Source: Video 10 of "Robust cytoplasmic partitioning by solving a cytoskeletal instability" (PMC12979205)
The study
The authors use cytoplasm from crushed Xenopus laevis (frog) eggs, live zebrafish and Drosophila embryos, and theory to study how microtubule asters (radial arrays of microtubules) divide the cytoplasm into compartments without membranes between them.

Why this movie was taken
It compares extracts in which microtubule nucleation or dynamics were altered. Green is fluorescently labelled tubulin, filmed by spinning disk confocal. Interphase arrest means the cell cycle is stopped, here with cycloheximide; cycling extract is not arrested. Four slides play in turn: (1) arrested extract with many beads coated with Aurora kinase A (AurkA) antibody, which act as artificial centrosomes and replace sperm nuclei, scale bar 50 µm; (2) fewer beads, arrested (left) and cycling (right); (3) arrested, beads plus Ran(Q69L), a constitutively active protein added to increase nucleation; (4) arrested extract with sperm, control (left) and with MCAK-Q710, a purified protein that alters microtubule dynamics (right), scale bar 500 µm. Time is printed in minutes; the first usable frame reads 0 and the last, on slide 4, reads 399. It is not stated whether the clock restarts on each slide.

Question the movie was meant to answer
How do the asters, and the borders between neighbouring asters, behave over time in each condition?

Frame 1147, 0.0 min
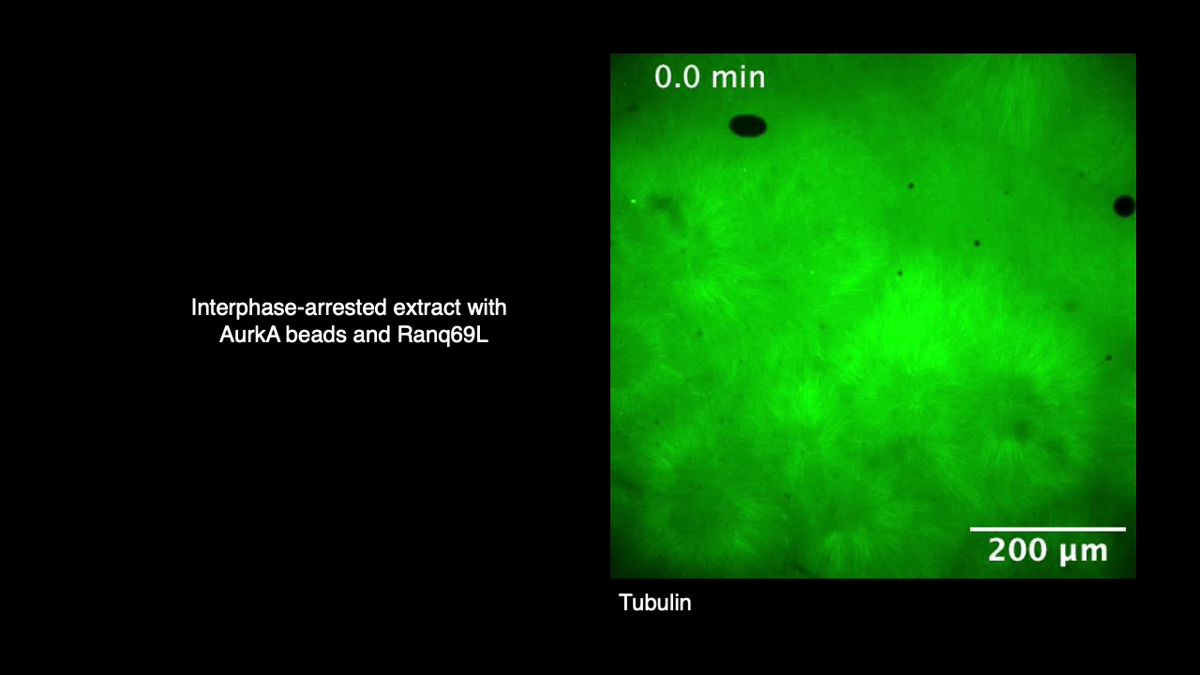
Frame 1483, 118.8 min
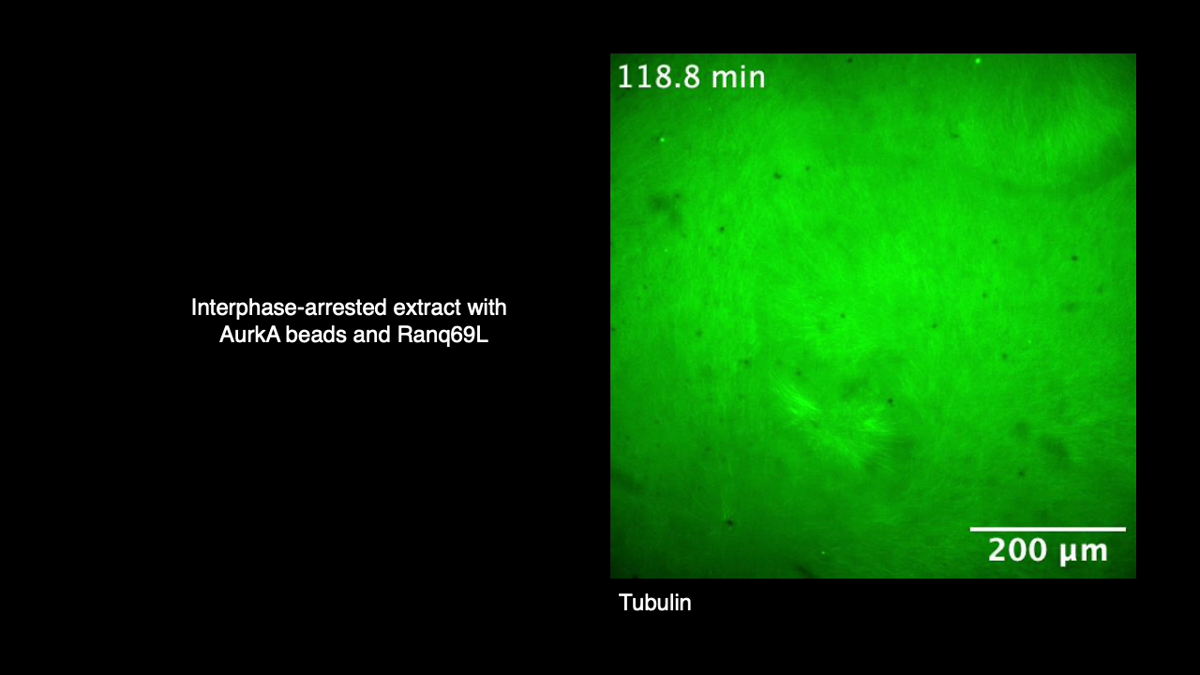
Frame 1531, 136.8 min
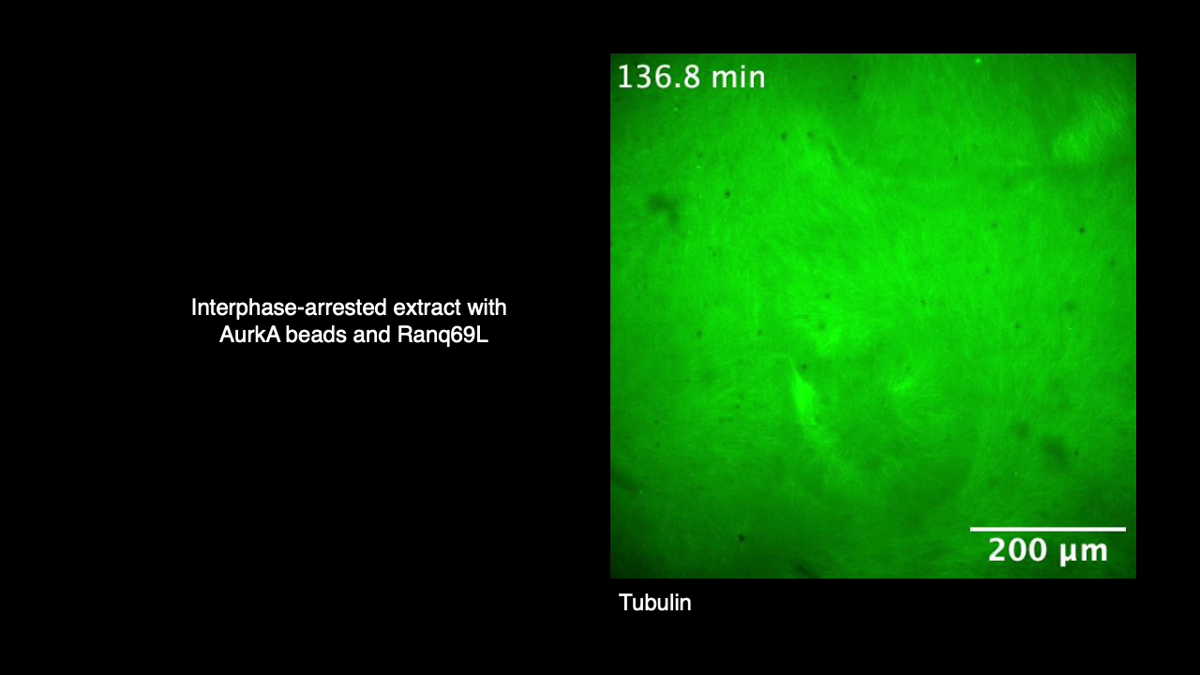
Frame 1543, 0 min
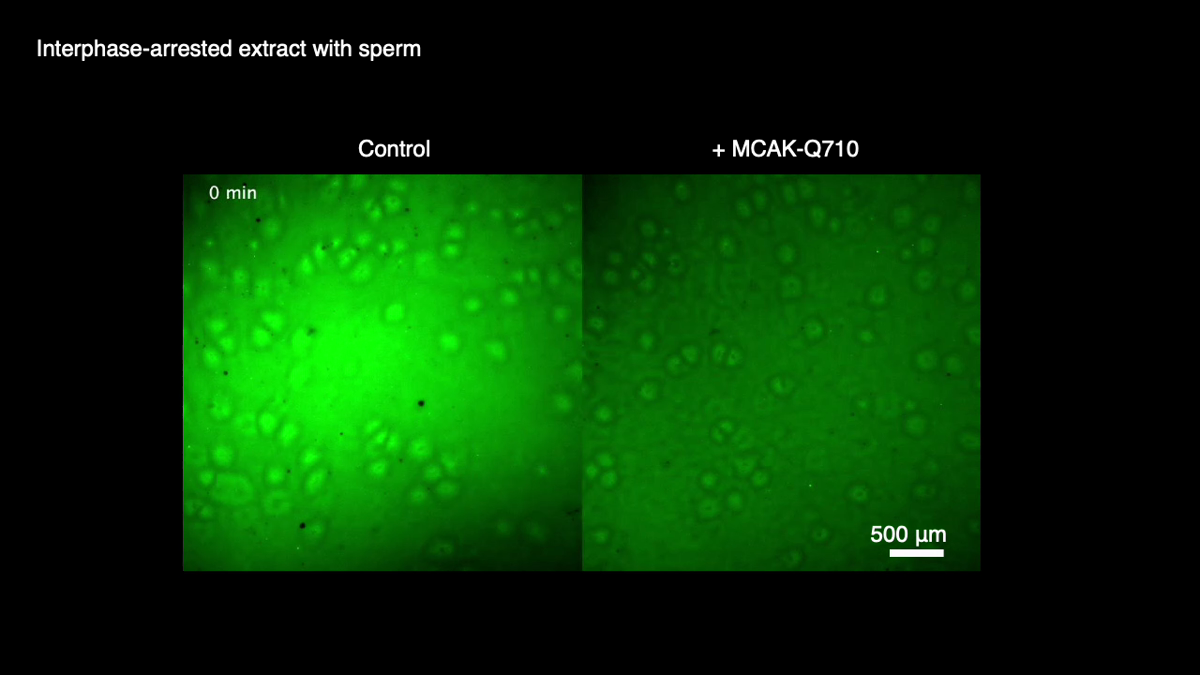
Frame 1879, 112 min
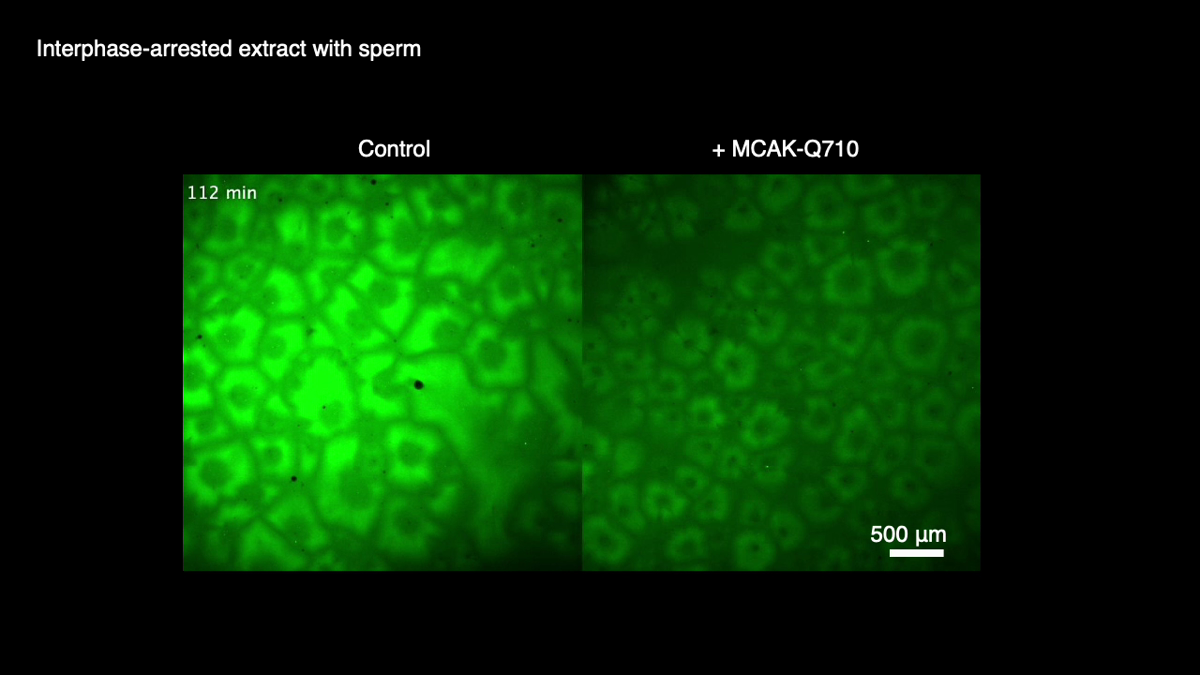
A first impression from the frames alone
Aster-free cytoplasm becomes tiled with small asters within 20 min. Seen: at 0 min the control asters are patchy and leave a broad central region nearly empty. By 20 min that region is filled with small, closely packed polygonal asters, and the treated field is tiled too. Established: egg extract can form cell-like compartments without sperm nuclei. Inference: expansion of the visible asters would give a few large territories in the empty region, not many small ones, so new centres probably appeared there. They could be late-maturing sperm, asters carried in from another depth, or self-organised centres without sperm. If they lack sperm, sperm density does not set the compartment number, and centres of different origin may differ in who invades whom. The central glare could have hidden small asters at 0 min.

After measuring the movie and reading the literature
Bare cytoplasm fills with extra small microtubule domains
In two frog-egg extract fields, 107 of 203 and 117 of 185 microtubule domain peaks at 31 minutes traced back to places with no visible aster at the start, but nothing in the movie marks whether these domains contain sperm.

What decides the first reader's idea, a marker of sperm in each new domain, is missing from this slide and could not be tested. What can be tested is whether the domains come from asters visible at the start, in one control and one MCAK-Q710 field.

The gap-filling is real. Both fields begin with compact asters separated by bare cytoplasm and are divided into small domains half an hour later. Glare is not the whole cause: saturation covers under 4% of the control panel and the unsaturated gap is blank at 1 min, though asters inside the glare are an exception.

The contents drift, so I traced 31-min peaks back by optical flow. In the control 107 of 203, and with MCAK-Q710 117 of 185, began more than 160 um from any visible aster. Splitting of peaks probably inflates these counts, and cruder fixed-frame counts with low thresholds gave 39 of 140 to 82 of 194. The origins also carried a small signal at 1 min, about a tenth of an aster's. So expansion of visible asters does not account for the tiling, but faint or out-of-focus precursors remain possible. Timing was overstated: control polygons are clear at 25–31 min, not 20.

The nearest test of sperm content is the Aurora B-inhibited, arrested slide of Video 6, which has a nuclear marker. There an aster-poor middle also fills. Of 45 segments without marker at 20.8 min, 12 gained it by 45.5 and 17 by 71.5 min; 28 did not. The result is mixed and rough. Late sperm contribute at least under that drug, and the sperm dose could supply unseen asters here too (depth unknown).

Sperm-free domains are nonetheless expected. Jin and colleagues report centrosome-independent asters and compartments in nuclei-free regions of arrested extract that also held sperm nuclei. Barasertib abolishes those asters and delays compartments in their hands, so the Video 6 slide may under-represent them. I infer a mixture; whether the sperm-free part is the majority is about even.

The paper reports smaller compartments and fewer invasions with MCAK-Q710 and shows snapshots; in the parts I read it does not count or discuss gap filling. Extended Data Fig. 8 was not opened. The general phenomenon is in print. A survival difference between the two kinds of domain would be new, but my tracking showed none clearly: 35/71 against 44/122 in the control, 29/65 against 43/106 treated. A nuclear and centrosome label with z-stacks, plus a no-sperm well, would settle origin.

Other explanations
(a) Late-maturing or out-of-plane sperm account for most new domains: about 40%. For: in the barasertib slide nuclear objects rise from 30 to 46 (20.8 to 45.5 min; 25 to 39 at the stricter threshold), and 12 of 45 marker-free segments gain marker by 45.5 min, 17 by 71.5 min. This is rough: segmentation over-splits (72 segments), nuclei move, boundaries are fixed at 45.5 min, and nuclei brighten as they import marker. Nominal sperm is 3,000 in about 26 ul, about 115/ul, i.e. 11.5/mm2 per 100 um depth (my arithmetic; depth unknown), against 5-7/mm2 visible. Against: 28 of 45 segments stay marker-free; late domains look irregular and coreless.
(b) Asters carried in from another depth or the side: about 5%. Lateral motion was corrected; vertical motion is untestable.
(c) Splitting of the expanding asters: <5%; origins lie >160-200 um from them.
(d) Glare, focus or display as the whole cause: <5%, though glare does act in the saturated patch. Treated brightness jumps near 14 min; local log-ratio filtering removes uniform changes, and the control has no such jump.

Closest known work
PMC12516129 (opened), Jin, Liu and Cheng 2025: in interphase-arrested Xenopus extract, centrosome-independent asters and cell-like compartments form, also in nuclei-free regions beside added sperm nuclei (their Fig. S2E and Movie 6, eight experiments; read about, not viewed). Same: organism, arrested extract, coexistence with sperm. Differs: about 8 nuclei/ul against nominally about 115/ul, no cytochalasin B, no MCAK-Q710. It also reports that barasertib abolishes the noncanonical asters and delays compartment formation. Left as new: only the occurrence of gap filling at this sperm dose and with MCAK-Q710, without proof of origin. Cheng and Ferrell 2019 is cited there for the original sperm-free compartments (not opened). PMC5207775 (abstract opening only): autocatalytic growth of large asters.

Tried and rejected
Fixed-frame watershed counts: edge false peaks and drift; replaced by optical flow. They gave lower unseeded fractions in some settings (72 of 167 control and 39 of 140 treated at 31 min; a check, low threshold: 82 of 194 and 44 of 171), which goes against a majority without seeds; the low thresholds there marked noise and edges as seeds. A check at the higher threshold gave 122 of 194 and 106 of 171. Seed-free share thus depends on the threshold.
Whole-frame phase correlation gave zero shift, contradicted by the optical flow; static text and borders probably dominate. Lineage survival, 31 to 111 min: control 35/71 (49%) seeded vs 44/122 (36%) unseeded; treated 29/65 (45%) vs 43/106 (41%); labels not drift-corrected, no claim made. Radial dark-core profile failed its positive control. Lagrangian pattern correlation is biased by the flow fit; it is already 0.41 and 0.38 at 1 min in the seed-free zones, so it does not show an absence of early pattern.

